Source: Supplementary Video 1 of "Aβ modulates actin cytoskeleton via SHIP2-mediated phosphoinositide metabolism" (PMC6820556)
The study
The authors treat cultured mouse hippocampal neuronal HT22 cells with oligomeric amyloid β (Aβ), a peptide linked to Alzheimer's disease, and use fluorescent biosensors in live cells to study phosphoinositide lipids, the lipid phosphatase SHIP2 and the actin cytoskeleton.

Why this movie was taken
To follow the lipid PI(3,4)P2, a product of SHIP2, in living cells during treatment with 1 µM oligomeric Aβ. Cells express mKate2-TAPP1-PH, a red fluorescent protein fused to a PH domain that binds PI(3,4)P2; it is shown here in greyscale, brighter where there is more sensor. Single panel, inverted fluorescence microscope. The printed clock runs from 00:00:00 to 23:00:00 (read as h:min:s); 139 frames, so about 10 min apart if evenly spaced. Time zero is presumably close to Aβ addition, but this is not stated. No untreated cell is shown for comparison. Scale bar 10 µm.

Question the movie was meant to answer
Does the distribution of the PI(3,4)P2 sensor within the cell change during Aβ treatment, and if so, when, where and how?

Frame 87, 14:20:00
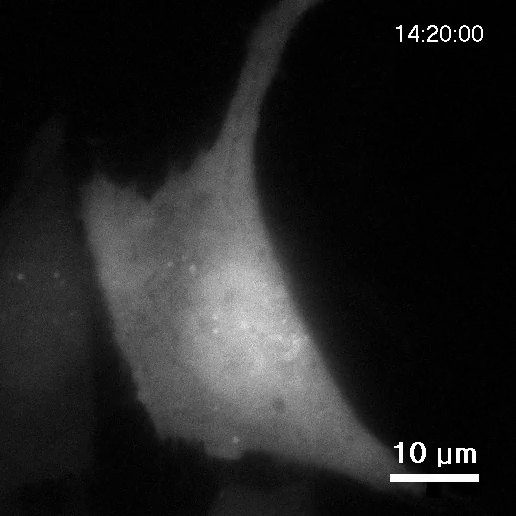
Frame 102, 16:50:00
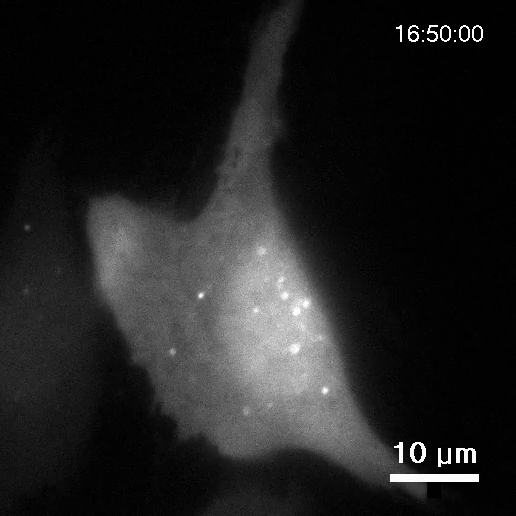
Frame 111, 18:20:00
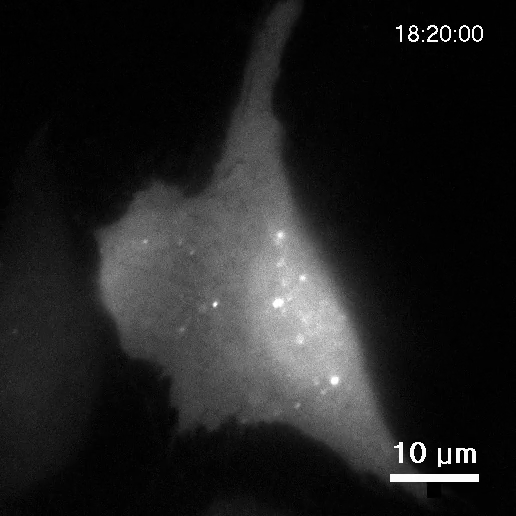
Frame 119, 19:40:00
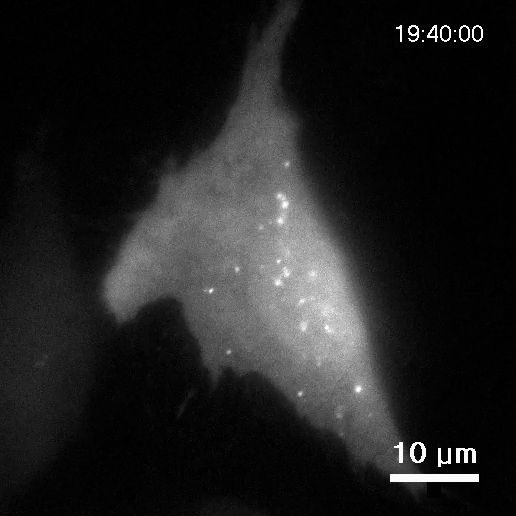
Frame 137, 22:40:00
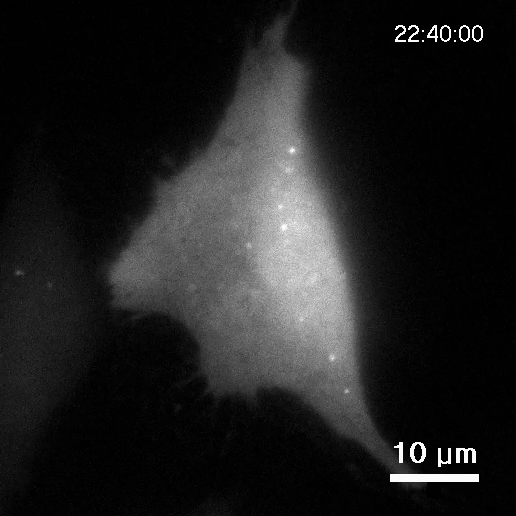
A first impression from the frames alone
Many-hours-delayed surge of PI(3,4)P2 sensor onto compact vesicle-like structures, without a matching rise in total sensor. Seen: the sensor is nearly smooth for the first hours. From about 15:20 to 20:00 many bright spots form, and earlier measurements put spot signal up several-fold while total fluorescence changes by only a few percent. No plasma-membrane rim appears. Known: TAPP1-PH binds PI(3,4)P2, and acute receptor-driven PI 3-kinase signalling usually acts in minutes at the plasma membrane. Inference: the lag and internal location fit a slow endosomal process better, such as accumulation of internalised Aβ, loss of a 4-phosphatase, or class II PI 3-kinase output. Aggregation of the sensor or a spontaneous change without Aβ is not excluded.

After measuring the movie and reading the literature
Lipid-sensor spots gather inside one Aβ-treated cell
In one of the two cells that can be counted in this amyloid-β-treated field, a red sensor for the lipid PI(3,4)P2 gathers on small spots, slowly at first and then in a clear wave at about 15-20 hours while total sensor stays level; the source paper already counts and plots this as lipid building up on late endosomes and lysosomes.

The late wave of sensor spots is real, but it is seen in one of the two cells that can be counted. In the central cell, spots number 1-2 per frame in the first four hours, about 8 from 10 to 15 hours, then 12, 15 and 18 between 15:20 and 20:00, and about 12 by 23 hours. The share of signal in spots rises at least 3.4-fold from just before the wave to its peak, while total cell signal changes by -2.7%.

Two results go against a broad claim. The cropped, dimmer neighbour shows no wave: 2.2 spots before, 1.2 at the peak. Dimming the central cell to match still leaves 13.4 of 17.5 spots, so faintness alone does not explain it. And before the wave, the central cell's total signal nearly doubles as its spots increase (r = 0.79). The slow early rise therefore cannot be separated from more sensor or a thicker cell.

For the wave itself, artefacts fare badly. Late frames dimmed to early brightness give the same count. Dark counterparts are almost absent, and 59% of spots have a near partner ten minutes later against 7.5% by chance. Edge sharpness does not improve during the wave, and edge profiles at ten times show no bright membrane rim. The spots are about 0.5 µm wide, so calling them vesicles needs the paper's markers.

The source paper reports the finding directly: vesicles from about 10 hours, increasing until about 20, in three plotted cells. One series has a lone zero at about 12.2 hours, where this movie has a blank frame, so it is very probably this cell. At 24 hours untreated cells have few vesicles, treated cells many, and a SHIP2 inhibitor lowers them. The spots overlap Rab7a and LAMP1.

So the reader's slow endosomal process fits in place and tempo, and the paper's evidence favours SHIP2. What sets the delay is untested. Aβ oligomers do build up in neuronal lysosomes over hours to days elsewhere, but Aβ was not followed here. Lost 4-phosphatase and class II PI 3-kinase are also untested.

Stress may contribute, because the paper shows similar spots after 48 hours of starvation. A lysosomal deposit of mKate2 is not excluded without a binding-dead sensor, and it is the brighter cell that surges; inhibitor and antibody results argue against this as the whole story. An earlier study saw the same sensor domain at the plasma membrane under Aβ. Overall: real, and already published.

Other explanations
(1) Detection or sensor-level effect: about 5% for the surge. Against: total -2.7%, dimming test, contrast-normalised counts. For: total nearly doubled earlier, so the 0-14 h rise is not separable.
(2) Medium or starvation stress: about 10% as main cause. For: the paper shows TAPP1-PH spots after 48 h starvation, no Aβ mentioned (Fig. 2d,g). Against: few vesicles in 24 h controls (Fig. 1g).
(3) Lysosomal or autophagic deposit, or aggregate, of mKate2 independent of lipid: about 15%. For: LAMP1 overlap fits; no mutant control; the cell that surges is the brighter one, the dimmer neighbour does not, as aggregation by expression level would predict. Against: AS09 lowers the spots, antibody staining agrees, count falls after 20 h at level total.
(4) Focus or shape change: contributor at most. Edge sharpness fell slightly rather than rose (r = -0.43). The cell does change shape, and edge sharpness also depends on shape, so this is not a perfect test.
(5) Spliced frames: one blank frame only, long before the surge.

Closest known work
Nearest: PMC6820556 (source, opened): same finding, same movie, probably same cell plotted. Left as new: only the details listed as absent from its text, from one cell.
PMC5106215 (passages opened): Aβ raises PI(3,4)P2 through FcγRIIb-SHIP2; TAPP1-PH-GFP goes to the plasma membrane in SH-SY5Y cells. Same lipid, sensor domain and enzyme; different place.
PMC7658065 (passages opened): Aβ42 oligomers enter hippocampal neurons, puncta from 1 h, growing over days in lysosomes; no PI(3,4)P2.
PMC6400549 (passages opened): PI(3,4)P2 made on endosomes recruits a trimeric TAPP1 PH sensor; the single domain is called insensitive. No Aβ.
PMC6381110 (passages opened): PI(3,4)P2 on late endosomes/lysosomes in cholesterol transport; no Aβ.
PMC8149851, PMC9531306 (search summary only): INPP4B on late endosomes.

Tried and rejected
First script gave no output. First mask merged the neighbour and a loose contrast cut counted noise. Second mask caught scale-bar edges as early spots and spoiled early rim ratios. Replaced by checks (counts) and 29 (rim, focus, neighbour). Focus gain as the cause: not supported. Dimness as the reason for the quiet neighbour: not sufficient. Searches for Aβ with lysosomal PI(3,4)P2 gave only the source as a direct match; the red-protein puncta search gave general cautions.

